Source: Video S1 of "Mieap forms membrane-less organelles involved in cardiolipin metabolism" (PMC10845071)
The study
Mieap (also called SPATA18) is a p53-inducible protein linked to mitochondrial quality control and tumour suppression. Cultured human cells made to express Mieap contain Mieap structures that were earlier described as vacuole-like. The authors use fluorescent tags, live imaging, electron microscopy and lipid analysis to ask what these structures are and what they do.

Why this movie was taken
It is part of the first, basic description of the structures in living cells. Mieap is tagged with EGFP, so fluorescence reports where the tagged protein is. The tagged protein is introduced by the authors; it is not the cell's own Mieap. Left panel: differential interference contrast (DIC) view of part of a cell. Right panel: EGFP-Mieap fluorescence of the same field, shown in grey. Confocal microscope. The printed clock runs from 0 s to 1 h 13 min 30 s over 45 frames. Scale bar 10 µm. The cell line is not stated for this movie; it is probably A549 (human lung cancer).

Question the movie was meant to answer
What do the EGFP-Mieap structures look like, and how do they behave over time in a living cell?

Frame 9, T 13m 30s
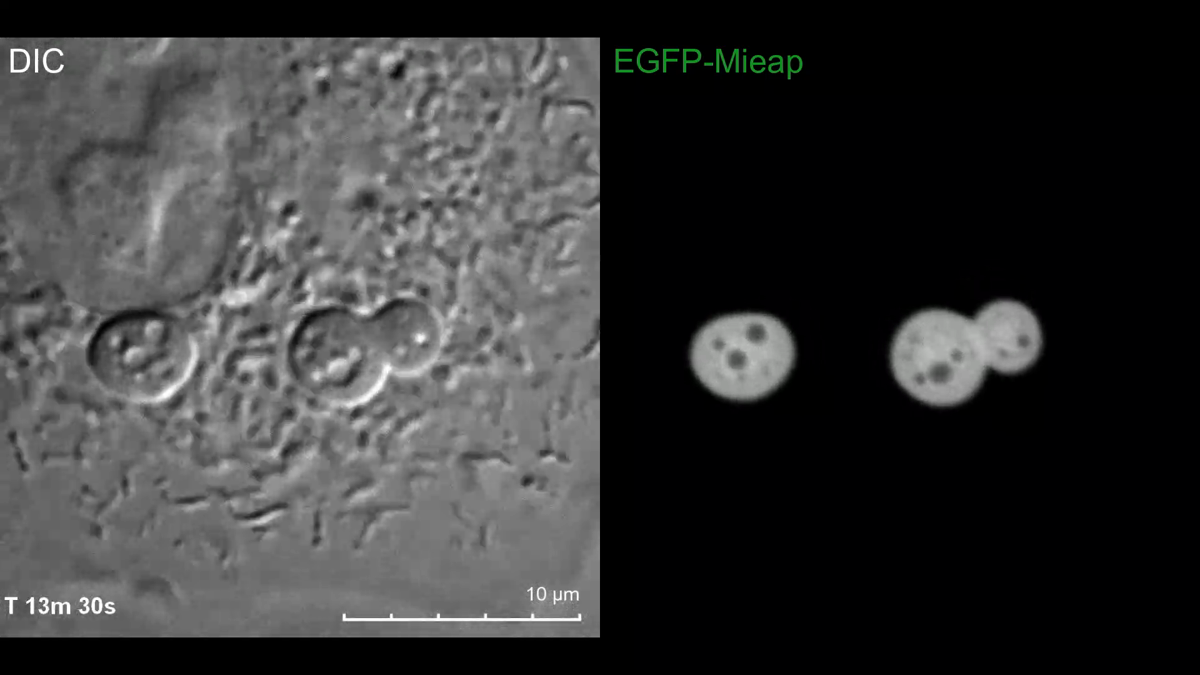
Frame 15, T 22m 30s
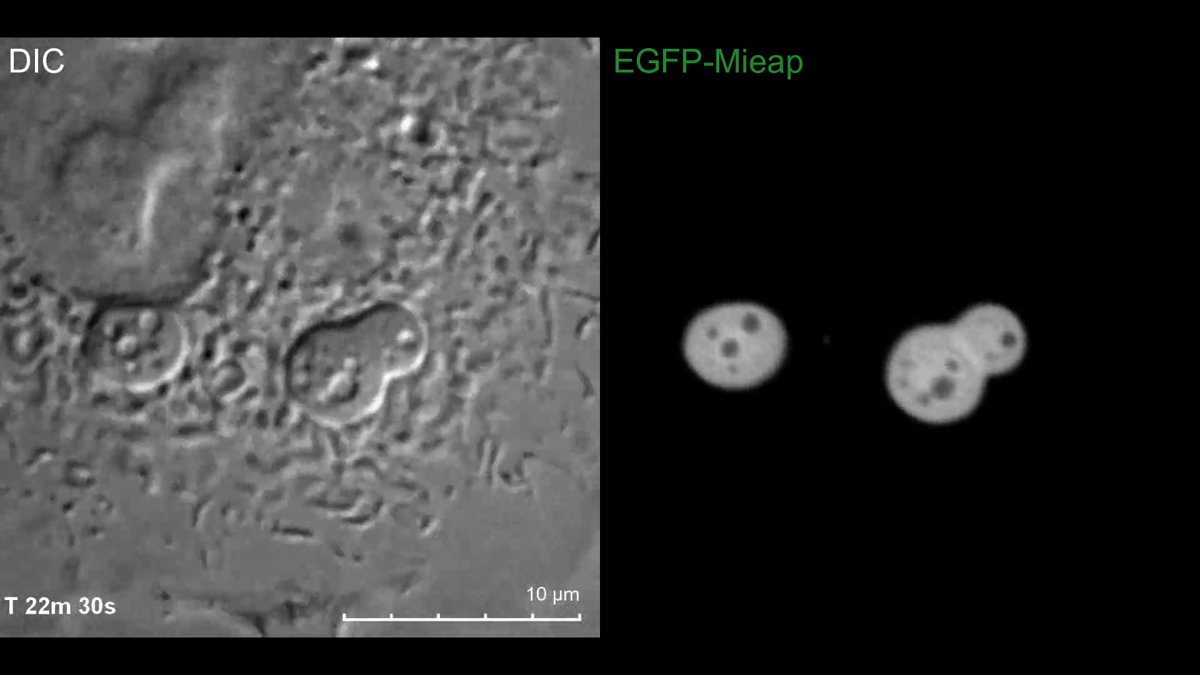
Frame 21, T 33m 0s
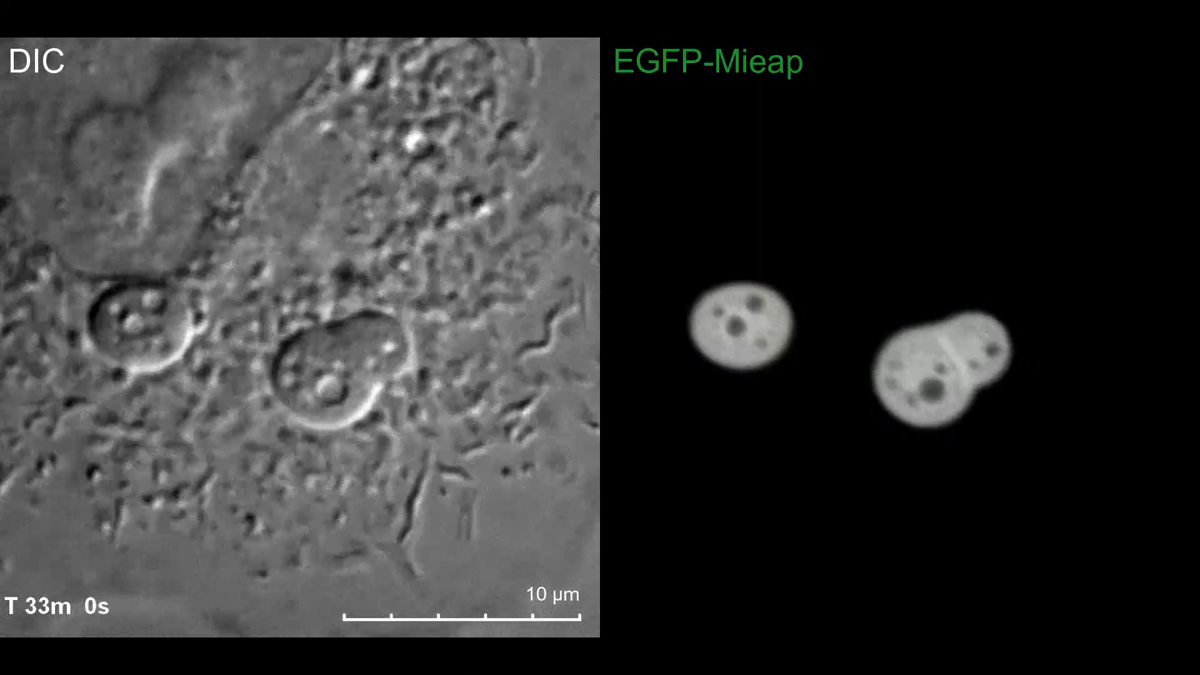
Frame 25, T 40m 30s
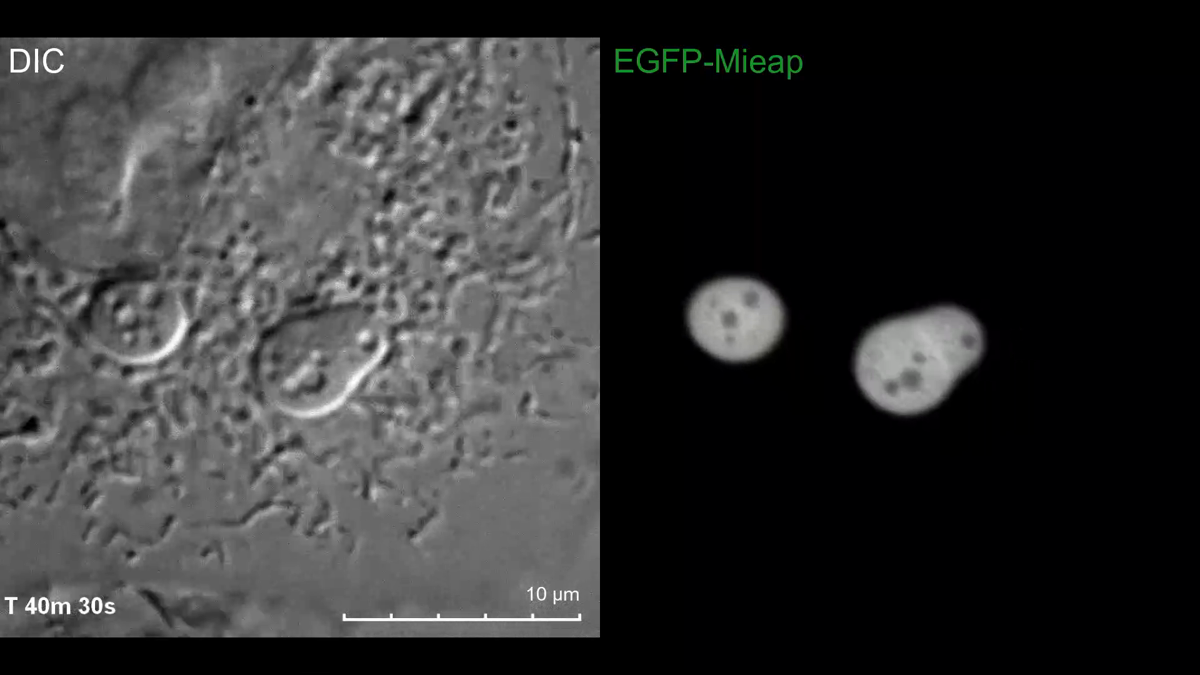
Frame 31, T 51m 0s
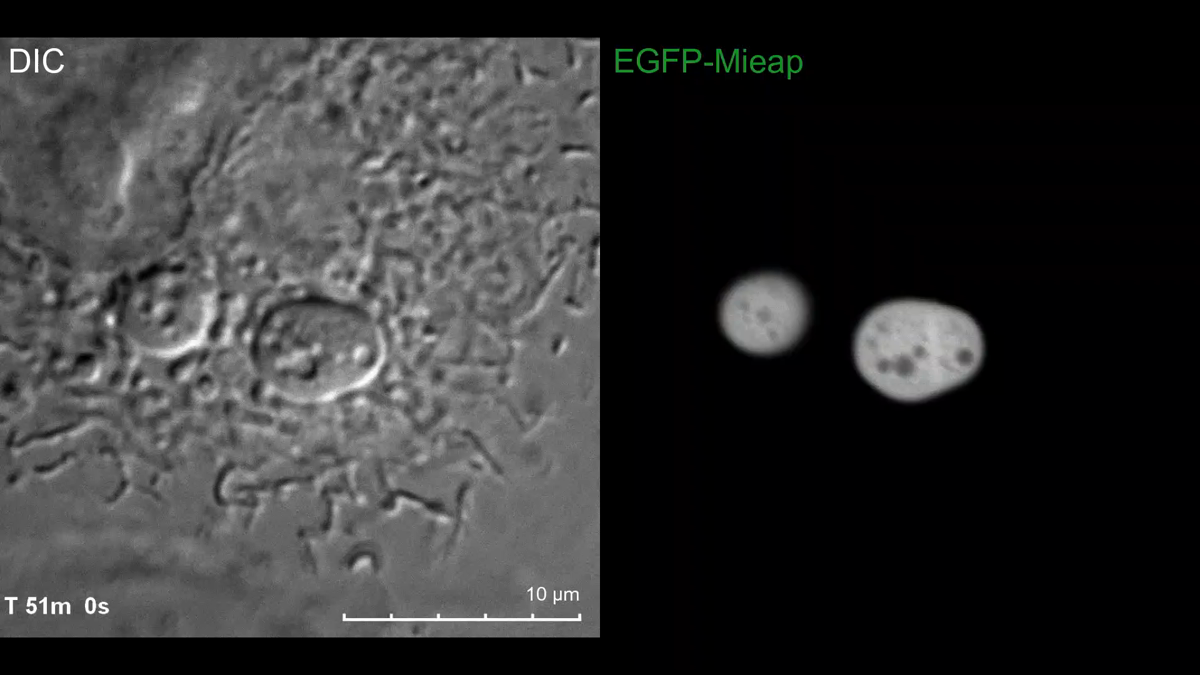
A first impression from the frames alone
Very slow coalescence, with relaxation over tens of minutes for bodies only a few micrometres wide. Seen: the pair passes from a necked dumbbell through pear and egg shapes to a blunt oval over more than an hour, and is still not round. Known: many protein condensates of similar size fuse within seconds. Inference: the interior has a high ratio of viscosity to surface tension, or it is viscoelastic, or an interface or shell limits flow. Such stiffness could suit a lasting reaction compartment or store. One event cannot separate these, nor show whether the oval would finally become a sphere.

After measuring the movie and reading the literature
Two Mieap droplets take an hour to merge
In one complete event, two Mieap droplets a few micrometres wide took over an hour to merge from a dumbbell into a nearly round oval, and a faint bright line stayed at the old contact plane; why it is so slow was not tested.

What cannot be settled comes first. The cause of the slowness needs many fusions of different sizes, mechanical tests and a membrane label during fusion. None is in these files, and one measurement speaks against the simplest answer: unfused oval bodies, 3 of 3 measured, did not round up.

What is seen is firm for one event. Two overexpressed Mieap bodies touch at about 5 min. Over the next 68 min their aspect ratio falls from 1.97 to about 1.2 while the neck widens from 1.2 to 3.5 um, without net gain in volume. One exponential with a time constant of 39-40 min describes the curve at three thresholds, and its two halves agree. But the last 13 min are almost flat, flatter than that curve, so the body may have stopped short of a sphere. A second, partial event in mmc5 falls from 1.79 to 1.65 in about 6 min, which fits 24-32 min only if it too ends round. That is 1 of 4 other movies opened; the rest showed no fusion in the frames sampled.

Slow merging is known. Human nucleoli take hours, held back by their surroundings. Frog nucleoli, analysed in the same way, give about 30-130 s/um; this Mieap pair gives about 510 s/um. Purified droplets can fuse in 0.03-1.8 s.

A high ratio of inner viscosity to surface tension is my preferred cause, at 45%. The paper's bleaching data cut both ways: strongly bleached spots refill only 9.9% in a minute, but weakly bleached ones 50%, and whole bodies 80% in 15 min. A membrane or shell, a partly elastic interior, and outside confinement remain live; the authors place the bodies inside mitochondrial membranes.

The first reader did not mention a bright line at the contact plane, 10-14% above its flanks from 15 to 70 min, and stronger than any other line along the axis in 30 of 30 frames. It may be a kept boundary or unmixed surface material; one event cannot tell.

The paper shows the movie as self-fusion, compatible with a liquid. In the text, supplement and figures I opened I found neither a fusion time nor the line. This is therefore a new case of a known kind: a timed fusion, n = 1 complete and 1 partial, with an unexplained seam, n = 1. Timing fusions of the fast-recovering d275 mutant and the barely recovering dCC mutant would test the viscosity reading.

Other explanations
1) Enclosing membrane or surface shell sets the pace: 22%. For: bodies are wrapped by mitochondrial membrane markers (Figs 1, 5); a seam remains. Against: neck opens smoothly. The ring in Fig S1A,B may be an antibody-access effect, since EGFP itself fills the body. No membrane label here. 
2) Viscoelastic or partly gelled interior with an arrested oval end state: 20%. For: flattening after 60 min; unfused bodies stay oval. Against: free plateau fits at 1.00-1.02; most protein mobile in 15 min. 
3) Resistance or squeezing by surroundings, such as the nucleus: 12%. For: ovals persist in 3 of 3 unfused bodies; human nucleoli are slowed by their surroundings. Against: mitochondria around the pair appear to move freely between frames (by eye). 
4) Focus, rotation or threshold artefact: 1%. Time constant is the same at three thresholds. 
Seam rivals: a kept Mieap-rich boundary; trapped surface material that has not mixed; local condensation in the neck. Not separable with one event.

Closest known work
Nearest: PMC6879204 (opened): human nucleoli take hours to round up, still rounding at 273 min, blamed on the nucleoplasm. Same: slow rounding of micrometre-sized bodies in living cells. PMC12146704 (opened): same exponential AR analysis in frog oocyte nucleoli, about 30 s/um by fusion and 130 +/- 60 by pipette; Mieap's single value is larger. PMC8514506 (opened): purified droplets fuse in 0.03-1.8 s; shear relaxation matters. PMC8613291 (opened): chromatin slows nucleolar fusion in simulation. PMC10845071 (source, opened). Seen in searches only: PMC8924231, PMC8811844, PMC11788481. What is left as new: a number for the pace of one Mieap fusion, and the lasting seam, also one event.

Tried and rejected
Neck-growth law: exponent 0.31-0.37 changes with assumed contact time at 90 s sampling, and differs from the 1/2 reported for nucleoli; not used. 'Not round at the end proves arrest': not safe, because unfused bodies are equally oval; the same fact also weakens the claim that the pair is heading for a sphere. Growth by uptake: no net volume gain. Seam as a first-contact overlap: it lasts after the neck has gone. Seam value at frame 4 invalid (gap between bodies). mmc6 neighbours as a fusion test: dropped, too short and no clear contact. My first report gave conflicting movie counts; the right count is four other movies. Times of unlabelled frames were filled in from the 90 s step with five missing points; frame 30 (48 min) is an assumption.

